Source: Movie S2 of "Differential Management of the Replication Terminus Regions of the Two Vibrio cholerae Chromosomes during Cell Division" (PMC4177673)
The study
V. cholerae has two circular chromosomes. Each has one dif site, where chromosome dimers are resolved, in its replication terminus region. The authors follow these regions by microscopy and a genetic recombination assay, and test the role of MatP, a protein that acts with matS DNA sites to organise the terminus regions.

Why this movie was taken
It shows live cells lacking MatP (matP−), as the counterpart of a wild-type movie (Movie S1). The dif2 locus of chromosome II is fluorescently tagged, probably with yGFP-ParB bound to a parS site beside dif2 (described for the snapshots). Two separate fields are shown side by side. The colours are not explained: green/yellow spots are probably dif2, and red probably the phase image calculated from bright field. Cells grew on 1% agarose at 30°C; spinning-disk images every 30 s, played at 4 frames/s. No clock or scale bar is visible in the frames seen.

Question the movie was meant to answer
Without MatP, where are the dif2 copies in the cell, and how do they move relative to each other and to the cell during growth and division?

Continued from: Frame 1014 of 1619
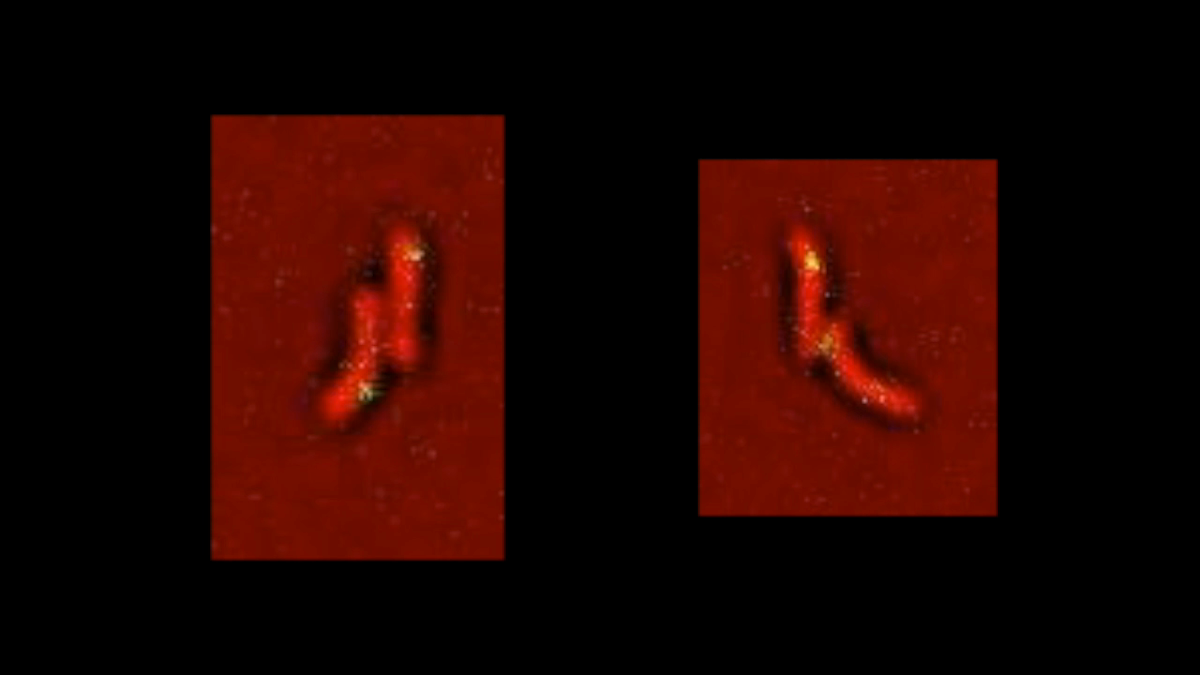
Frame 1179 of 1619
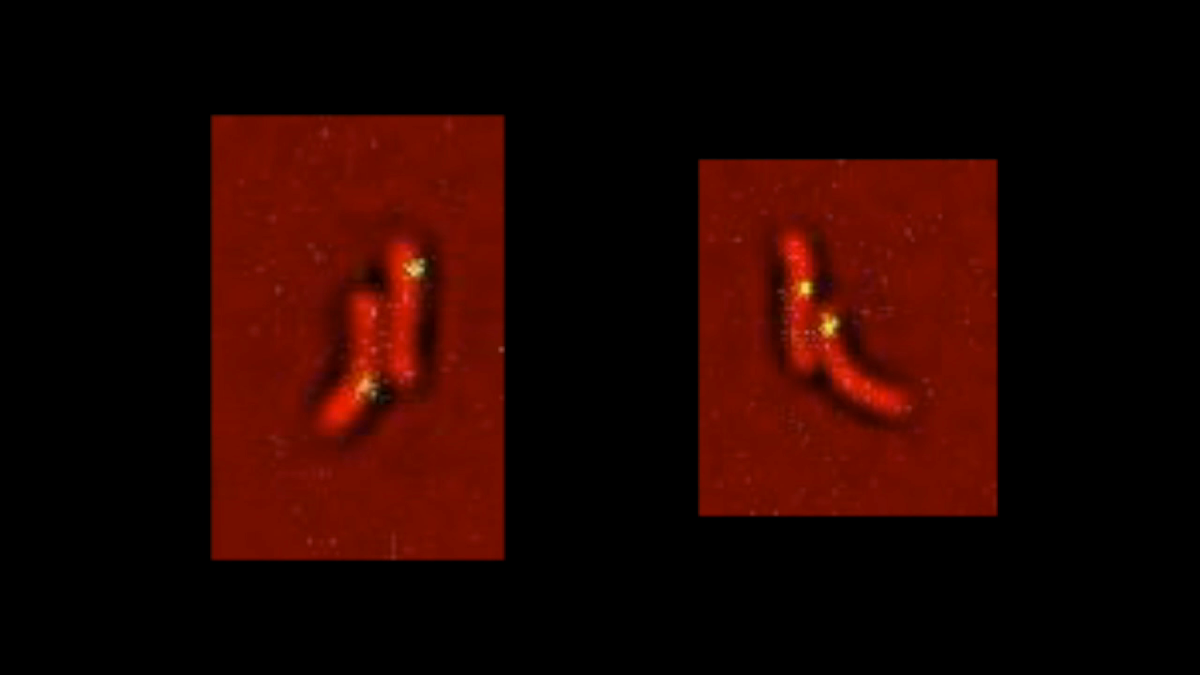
The right pair's daughters start life with dif2 in very different places and treat it differently. In the lower daughter, the locus sits close to the tip of the new pole and stays there while the two newborns remain overlapped, which supports my tentative assignment of that copy to this cell. Wild-type newborns also carry dif2 toward the new pole, about 0.28 of the length from it (PMC4091711), so this cell is nearer the usual layout than its sister. In the upper daughter, dif2 first hovers a little over a quarter of the cell length from the old pole, drifts slightly inward, then steps to about two-fifths at the end. The cell barely lengthens, so nucleoid rearrangement is the likelier cause. This late step may reverse, so it is not yet evidence of capture at midcell.

In the left field, the lower daughter brings dif2 from about a third of the way from its old pole to roughly midcell early in the interval. The locus dims and scatters there for several minutes, mostly along the cell edge, then falls back to about a third at the end. Midcell can therefore be reached without MatP but was not kept here. The upper daughter's locus moves in and out of its old-pole tip. All four newborns still show one focus, so none has visibly separated new dif2 sisters.

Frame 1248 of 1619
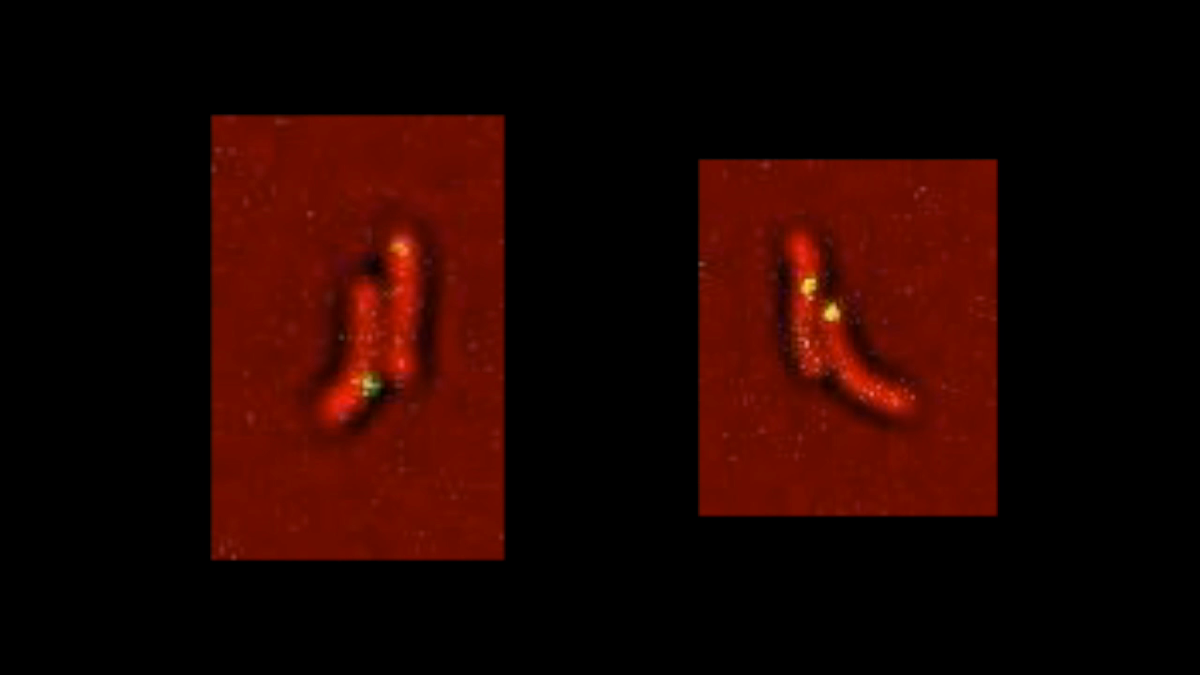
The newborns hold dif2 in very different places along the cell, and each locus now mostly keeps its own position. In the right pair's upper daughter, the inward step I thought might reverse has lasted: dif2 jiggles at about two-fifths of the cell length from the old pole. This could be the nucleoid settling into the new cell, and does not by itself show capture at midcell. Its sister stays at the new-pole tip of the lower daughter even as that tip advances a little along its neighbour, bringing the two loci closer together although they lie in separate cells. The terminus there probably still lies at the nucleoid's outer edge, with little pull inward.

In the left field, the upper daughter's locus returned early to the old-pole tip and stayed, dimming at the end. The lower daughter's locus remains about a third of the way along as its cell lengthens slightly. All four cells still show one focus, so none has visibly separated new sisters.

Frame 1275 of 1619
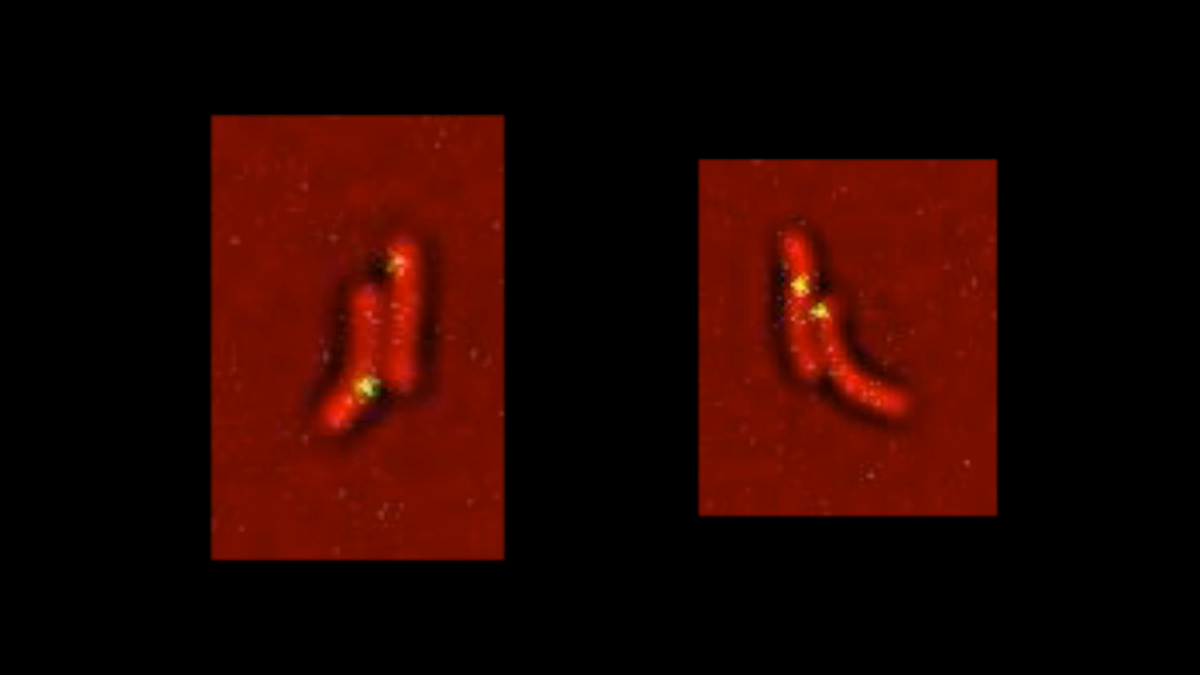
The dif2 loci keep their positions along the four newborns, with small local movements best explained by loosely held DNA. In the left field's upper daughter, the locus comes slightly off the old-pole tip early, to roughly a seventh of the cell length, then lies along one side of the cell before crossing to the other at the end. The lower daughter's locus in the same field barely shifts sideways, so a simple misalignment of the whole field is unlikely. This terminus is therefore probably not fixed to the pole itself, though it stays in the polar region.

The lower daughter's locus remains about a third of the way along. In the right pair, dif2 stays near two-fifths in the upper daughter and close to the new pole in the lower one, where the tip may now extend just past it. That is too slight to show inward segregation. No cell shows two dif2 foci.

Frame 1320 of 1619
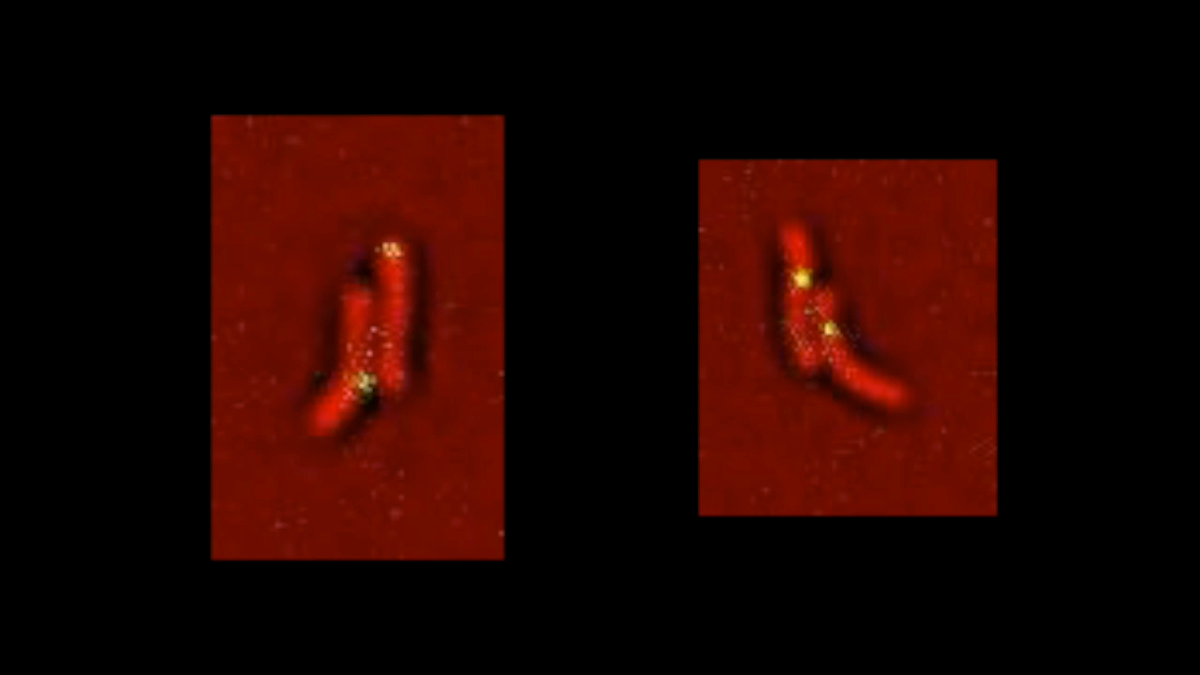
The lower daughter of the right pair finally lets its dif2 locus leave the new pole. The locus held near the tip for most of the interval, then stepped inward at the end to roughly a quarter of the cell length. The cell did not lengthen to match, so its nucleoid probably shifted or relaxed away from the old division site. The delay and sudden step fit a loose terminus better than steady transport, but this single move could reverse and stops well short of midcell. Its sister in the upper daughter stays near two-fifths, so the two newborns reposition dif2 independently.

In the left field, the upper daughter's locus returns to the old-pole tip, comes slightly off it, then returns again: continued roaming within the polar region. The lower daughter's locus stays about a third of the way along. Faint specks nearer its middle are too diffuse to count as a separated sister, so all four cells still show one clear focus.

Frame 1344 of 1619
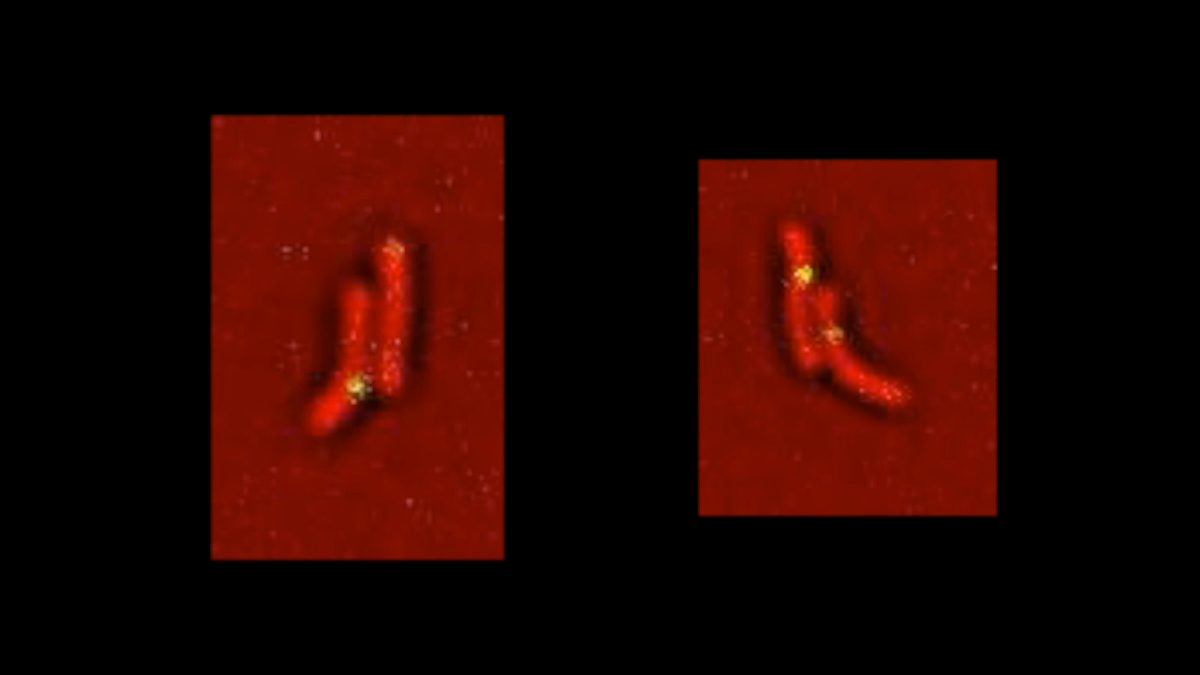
The lower daughter of the right pair keeps its dif2 locus away from the new pole, so the inward step I thought might reverse has lasted. The locus stays at roughly a quarter to a third of the cell length and edges slightly further inward. Its nucleoid has probably settled into a new arrangement, but dif2 still stops short of midcell. The focus weakens, recovers and ends dim without changing place, which fits weak signal or focus. In its sister cell, dif2 only jiggles near two-fifths.

In the left field, the upper daughter's locus remains in the old-pole region, dimming at the end. The lower daughter's locus holds at the cell's edge, then shifts at the end toward the cell axis and slightly toward the old pole, as loosely held DNA might; this may not last.

The faint specks elsewhere are too scattered to count as new foci, so no cell has visibly separated new dif2 sisters.

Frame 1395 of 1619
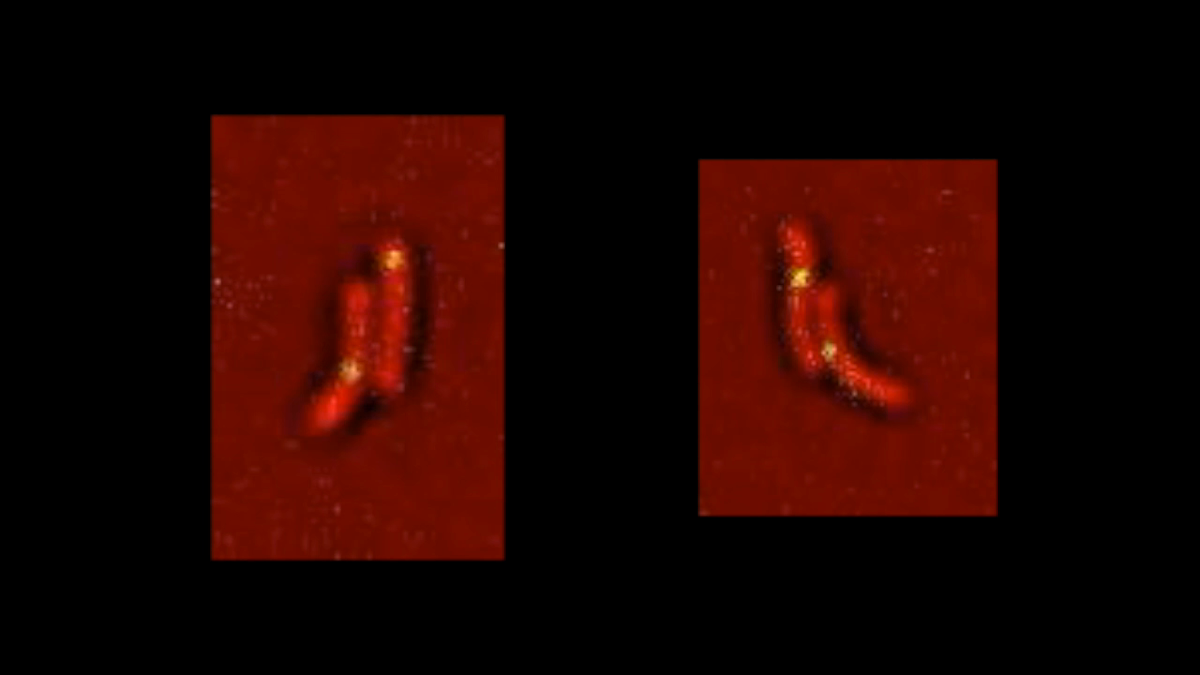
Two of the four newborns bring dif2 closer to their middles, one by drift and one by a late step. In the right pair's lower daughter, the locus keeps drifting away from the new pole, from under a third to about two-fifths of the cell length, extending the inward move of the last two notes. In the left field's lower daughter, the shift toward the old pole reversed at once: dif2 hugged the cell edge for most of the interval, then crossed the cell axis toward the middle, to about two-fifths or slightly more. This cell had already visited midcell and lost it, so the new step may not last.

With little matching elongation, nucleoid reorganisation, perhaps as replication proceeds, probably brings the terminus inward. If so, approaching midcell may not need MatP, even if staying there does. The other two loci do not join in. The right pair's upper daughter holds dif2 just under two-fifths from its old pole. The left field's upper daughter is the exception in position: its dif2 brightens but remains about a seventh of the way from the old pole. All four cells still show one clear focus.

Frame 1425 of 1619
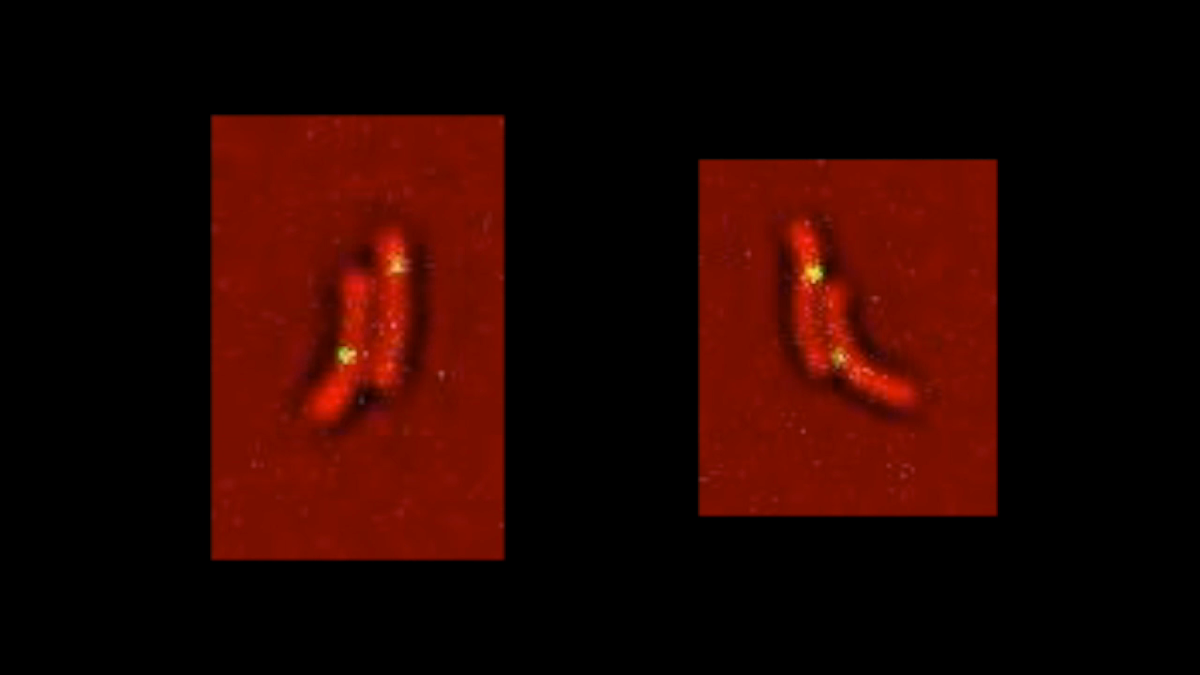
The last of the four newborns now also brings dif2 away from its old pole. In the left field's upper daughter, the locus drifts gradually inward from about a seventh to a little over a fifth of the cell length, dimming as it goes. The cell hardly lengthens, so its nucleoid is probably rearranging. This cell now looks less like an exception and more like a late one, although its locus has left the tip and returned before.

The other three loci mostly keep their positions along the cell. The left field's lower daughter keeps dif2 near two-fifths, so that late step has lasted, while the locus crosses to the cell's outer edge at the end. In the right pair, the upper daughter's locus also moves sideways to the edge next to its sister cell. Loose terminus DNA can therefore wander across the cell while staying near the middle lengthwise. All four cells still show one clear focus, so none has visibly separated new dif2 sisters.

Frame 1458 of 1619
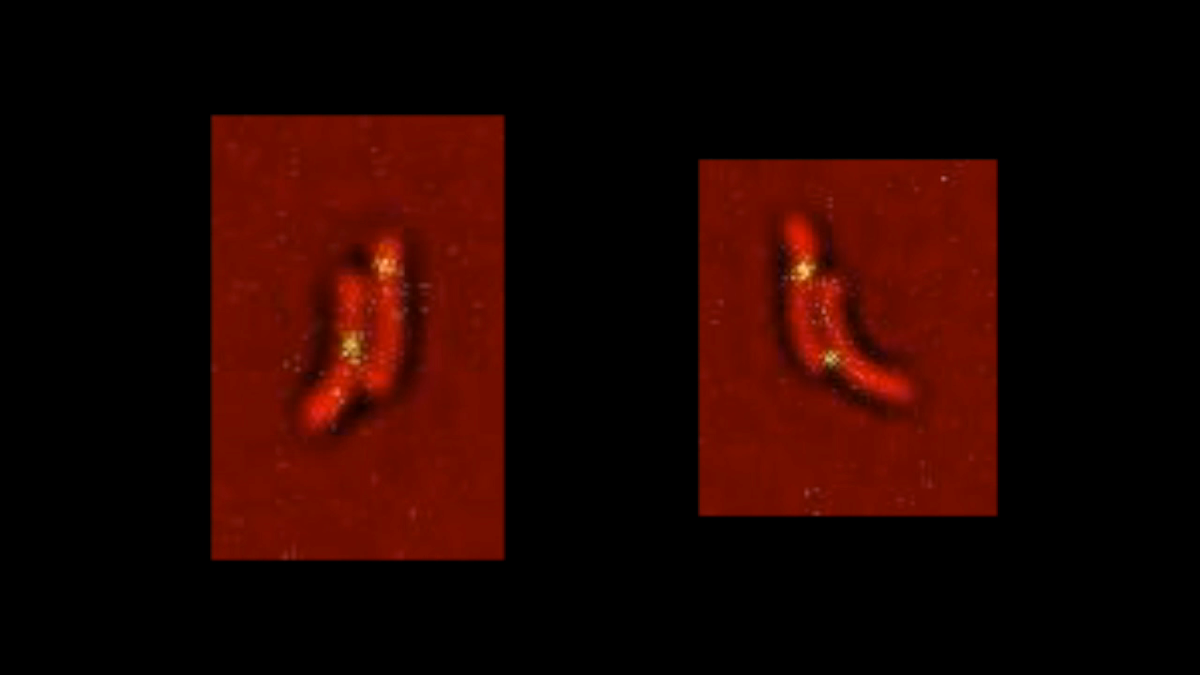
The left field's lower daughter brings dif2 back to about midcell, where it had lingered earlier. The locus leaves the outer edge of the cell and fades into scattered specks. It reappears dim on the cell axis about halfway along, then brightens there, having advanced from a little over two-fifths of the cell length. The cell lengthens only slightly, so nucleoid rearrangement probably carried the terminus inward, perhaps as replication proceeds. This strengthens the idea that arriving at midcell does not require MatP. Whether replicated sisters can stay there without it is a separate question, which this cell has not yet reached.

The other loci mostly hold their positions along the cell. In the left field's upper daughter, dif2 stays between a fifth and a quarter of the way from the old pole, so its inward drift has at least slowed. In the right pair, the upper daughter's locus returns from the edge toward the axis, while the lower daughter's remains close to midcell and flickers in brightness. All four cells still show one focus and no clear constriction.

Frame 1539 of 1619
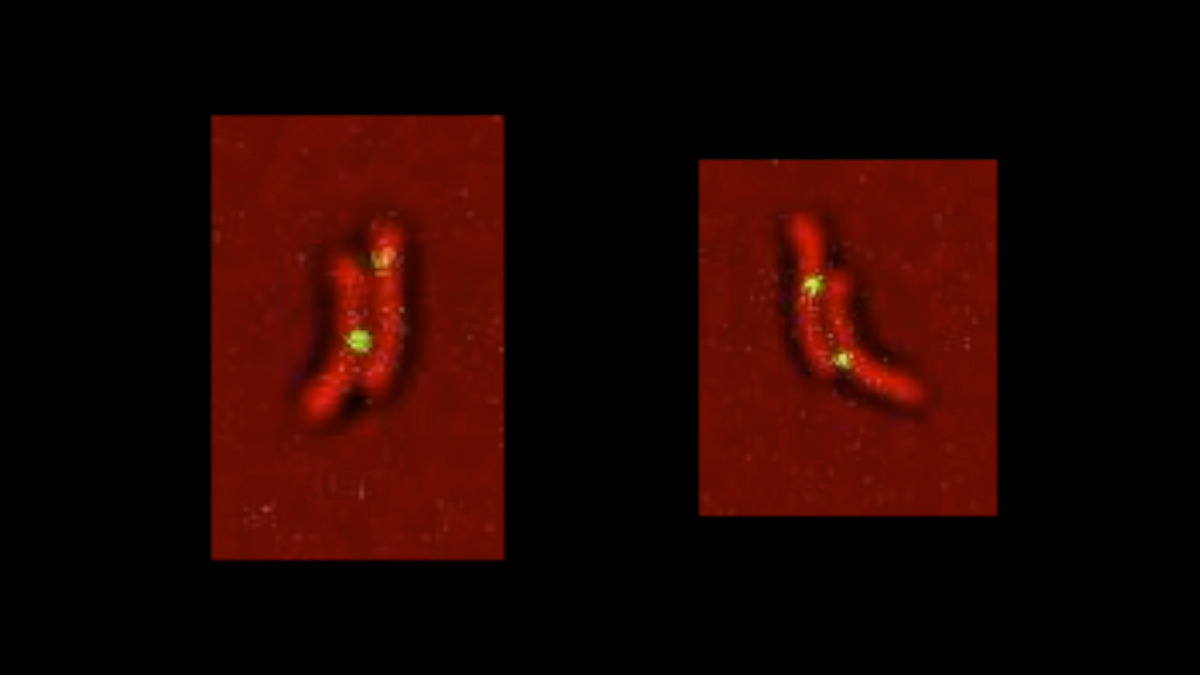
Two of the four cells now hold dif2 at midcell as one focus, so the terminus can stay there for a while without MatP, at least before its sisters visibly separate. In the left field's lower daughter, the locus remains about halfway along while the cell lengthens modestly, and its focus becomes brighter and more compact. Two unresolved copies could cause this, as could more bound ParB or better focus; a speck beside it was too brief to be a sister. The right pair's lower daughter also keeps dif2 near its middle.

The right pair's upper daughter lets dif2 visit its outer edge, then return across the axis, ending slightly nearer midcell. Its nucleoid is probably still rearranging gradually. The left field's upper daughter lags: dif2 shifts toward the edge beside its sister cell and dims, but stays about a fifth of the way from the old pole. Still, no cell shows separated sisters or clear constriction, so retention after replication remains untested.

